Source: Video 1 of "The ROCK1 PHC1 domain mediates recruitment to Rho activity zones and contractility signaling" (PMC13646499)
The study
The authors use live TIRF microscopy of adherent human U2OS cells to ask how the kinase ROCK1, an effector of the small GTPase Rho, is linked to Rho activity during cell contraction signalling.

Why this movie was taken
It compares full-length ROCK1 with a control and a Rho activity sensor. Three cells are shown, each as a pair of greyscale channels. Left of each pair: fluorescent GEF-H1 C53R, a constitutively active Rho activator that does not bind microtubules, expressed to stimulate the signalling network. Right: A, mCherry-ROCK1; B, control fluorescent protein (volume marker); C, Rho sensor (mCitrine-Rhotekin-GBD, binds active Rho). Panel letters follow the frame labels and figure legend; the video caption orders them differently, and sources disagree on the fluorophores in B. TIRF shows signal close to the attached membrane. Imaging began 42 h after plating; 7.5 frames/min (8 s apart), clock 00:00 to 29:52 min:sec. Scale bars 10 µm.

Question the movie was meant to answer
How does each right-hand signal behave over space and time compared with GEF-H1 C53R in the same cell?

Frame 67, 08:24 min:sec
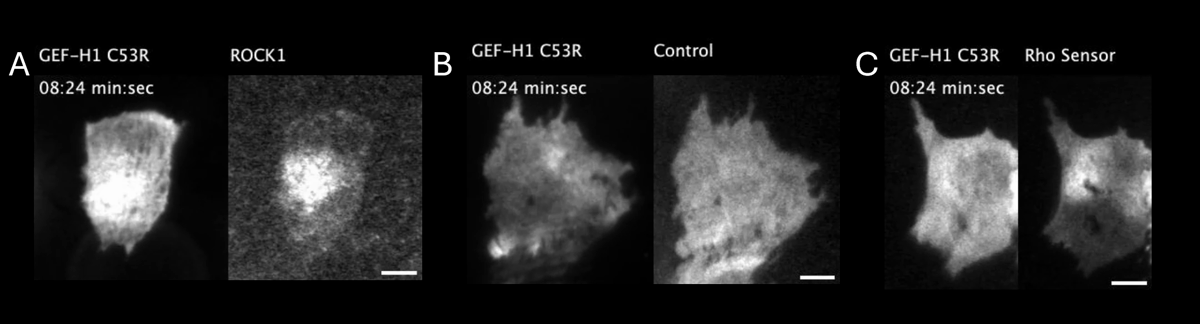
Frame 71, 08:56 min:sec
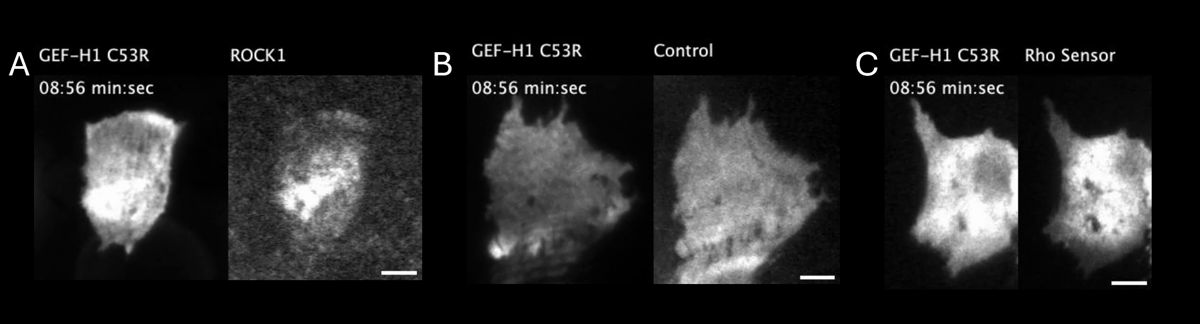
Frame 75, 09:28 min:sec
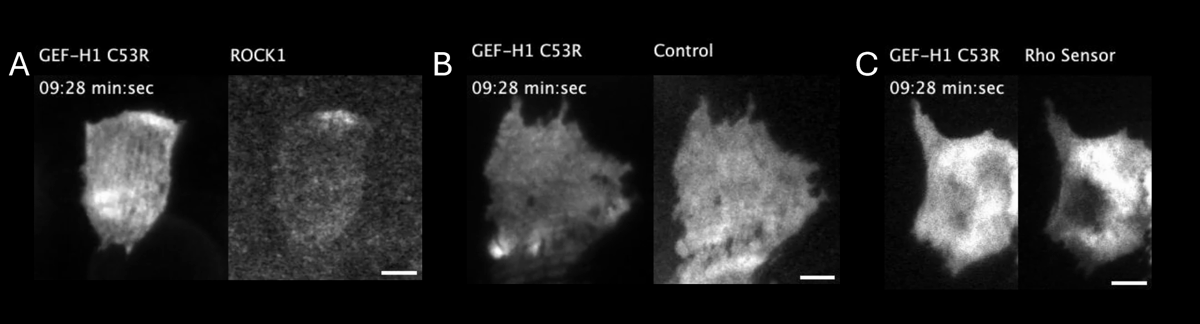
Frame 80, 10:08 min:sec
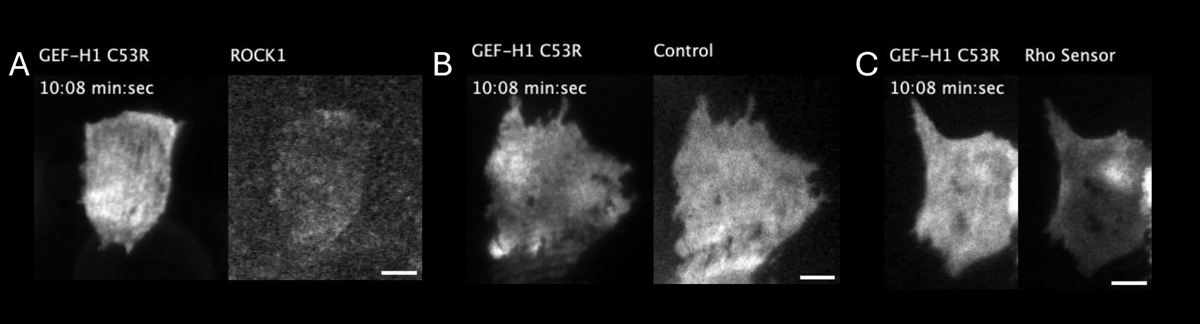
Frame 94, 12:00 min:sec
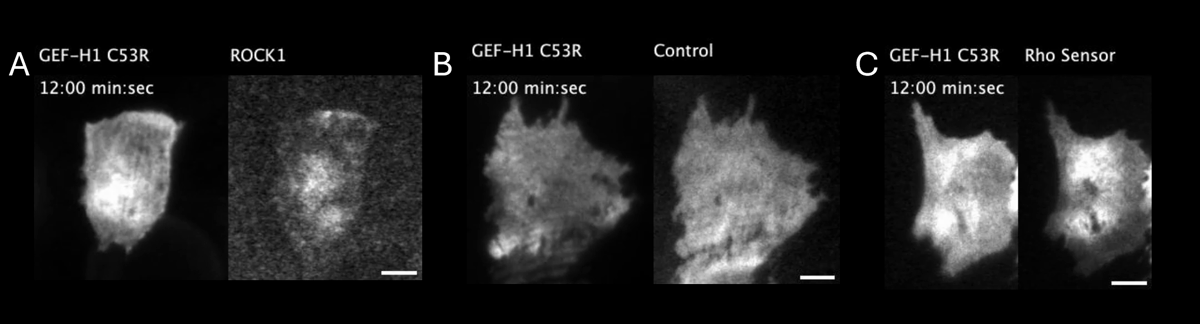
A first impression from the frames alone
Most pulses die at nearly the same place, wherever they started. Frames show: the last patch of active Rho is a compact or oblique patch on the neighbour-facing side at 04:48, 10:08, 13:28, 22:56 and 28:48-28:56. The 04:48, 10:08 and 22:56 patches nearly superimpose. Ignition varied (neighbour-facing margin for the first pulse, concave margin, protrusion base, far end), and in the first pulse the patch lay in the same flank that helped start it. The gap that opened at 12:08-12:16 did not abolish the bias, so intact contact with the neighbour is not required. Inference: this cortex may have weaker or slower inhibition (less myosin or RhoGAP), or it may simply lie farthest from the usual ignition zones. The first pulse argues against pure distance.

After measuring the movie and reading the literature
Whole-cell Rho pulses fade at one spot
In one human cell, the five (of seven) Rho pulses that swept nearly the whole attached surface faded out last within a few micrometres of one another although they began in different places, at a patch of cortex that stays active longer than most of the cell.

Does a wave of Rho activity go out in the order it was lit, or do some parts of the cortex hold on longer? First, what counts against the second answer. Two of seven pulses in the Rho-sensor cell do not end at the shared site. Four of six other cells show no clustering of pulse endings, by a weak test. No movie carries a nuclear, myosin or RhoGAP marker. So the claim is about whole-cell pulses in one cell, with one other cell (V2A) agreeing clearly. 

Within that limit it is strong. The five pulses that swept nearly the whole footprint had last active patches a mean 2.9 um apart, against about 14 um for random points; keeping all seven pulses, p=0.010. They started at scattered places. 

The first reader asked whether duration is uniform and the ending set by activation order. Duration is not uniform: 41 to 91 s at half-maximum, with a map that repeats between pulses (mean r 0.66) while onset maps do not. Adding the durations seen in other pulses to onset, with nothing fitted, predicts shut-off with R2 0.52-0.77 and the ending within 6-15 px, against 21-82 px for onset alone. The map beats random smooth maps in four of five pulses. It fails for P7, adds nothing unfitted for P6, and does not explain the partial pulses P4 and P5. Amplitude, clipping and drift do not account for the pattern, and GEF-H1 shows similar sites with weaker map agreement. 

The site also lies in a dim disc of the quiet GEF-H1 image, which holds 72-95% of last-off pixels of those five pulses. Disc duration exceeds the remaining neighbour-facing flank in all five, narrowly in P6 and not in P4. The disc may be the nuclear footprint; that is inference, and since all five endings share one place, the overlap is effectively one coincidence (chance 12%). A property of the neighbour-facing flank remains possible. Weaker inhibition, the first reader's suggestion, is untested. 

The source paper's passages do not report this; its figures were not available to view. Nearest opened work finds myosin pulses enriched under the nucleus in U2OS (PMC7877910); what is left as new is the repeatable duration map and shared ending. Graessl 2017 could not be checked. Several sensor cells with a nuclear marker and myosin or RhoGAP would decide it.

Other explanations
1. Firing order or distance alone: fails in P1 and P2 and misplaces all five death sites by 21-82 px, but explains most of P6 and is the better account of P5. ~10%. 
2. Neighbour-facing flank or contact as the cause of the map: for, 90-100% of last-off pixels of the five and 80% of P4 lie on the flank; against, flank outside the disc is shorter-lived than the disc in 5 of 5, and the site persists after the gap opens. Not excluded; ~35% as the cause. 
3. Scattered light or overlap from the saturated neighbour: may shape the P3 and P7 margin patches; P1, P2 and P6 patches stand clear of the edge. ~8%. Neighbour time course is clipped, so not testable. 
4. TIRF or display effect: FWHM is gain-independent, absolute thresholds and the second channel agree, but GEF-H1 and sensor share the optics, so a depth effect under an organelle is not excluded. ~8%. 
5. Chance or selection of five pulses: p=0.010 with all seven kept. ~3%. 
6. Peculiar to this cell: 4 of 6 other cells do not show it; likely for any general claim.

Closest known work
PMC7877910 (opened, passages), nearest: in U2OS by TIRF, myosin IIA pulses are more frequent under the nucleus (19 cells); it cites Graessl 2017 for RhoA pulses mainly near the cell centre. Same: cell line, ventral cortex, position-dependent pulses. Differs: frequency of myosin pulses, not Rho duration or where a sweeping pulse ends. Left as new: a repeatable duration map and shared death site in one cell. 
PMC7710677 (opened, passages): same GEF-H1 C53R/Rhotekin-GBD system; pulses, waves, and the nucleus and cell-cell junctions named as sources of mechanical input to myosin; no fixed extinction site in passages read. 
PMC11966648 (opened, passages): Rho-GEF-H1-myosin reaction-diffusion theory; heterogeneity only as cited background. 
PMC9206115 (search abstract only): RhoGAP RGA-3/4 chases Rho waves. 
Graessl 2017 was not found in the open collection, so it is unchecked and could contain related maps.

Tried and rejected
Fixed threshold with first/last crossing in a window was contaminated by adjacent pulses and edge activity; replaced by contiguous half-maximum around each pixel's peak. Fitted R2 from a check was replaced as the main evidence by unfitted prediction and a random-map null, because fitted coefficients raise R2 even with random maps (median 0.15-0.73 in the five). The cross-cell event test merged pulses and found no events in the GEF panel of cell C, so its negatives are weak. Duplicate or near-duplicate frames (1-4, 116-117, 119-120, 182-183) avoid the shut-off phases of the five pulses. The disc was not tested with a nuclear marker because none exists in these movies.

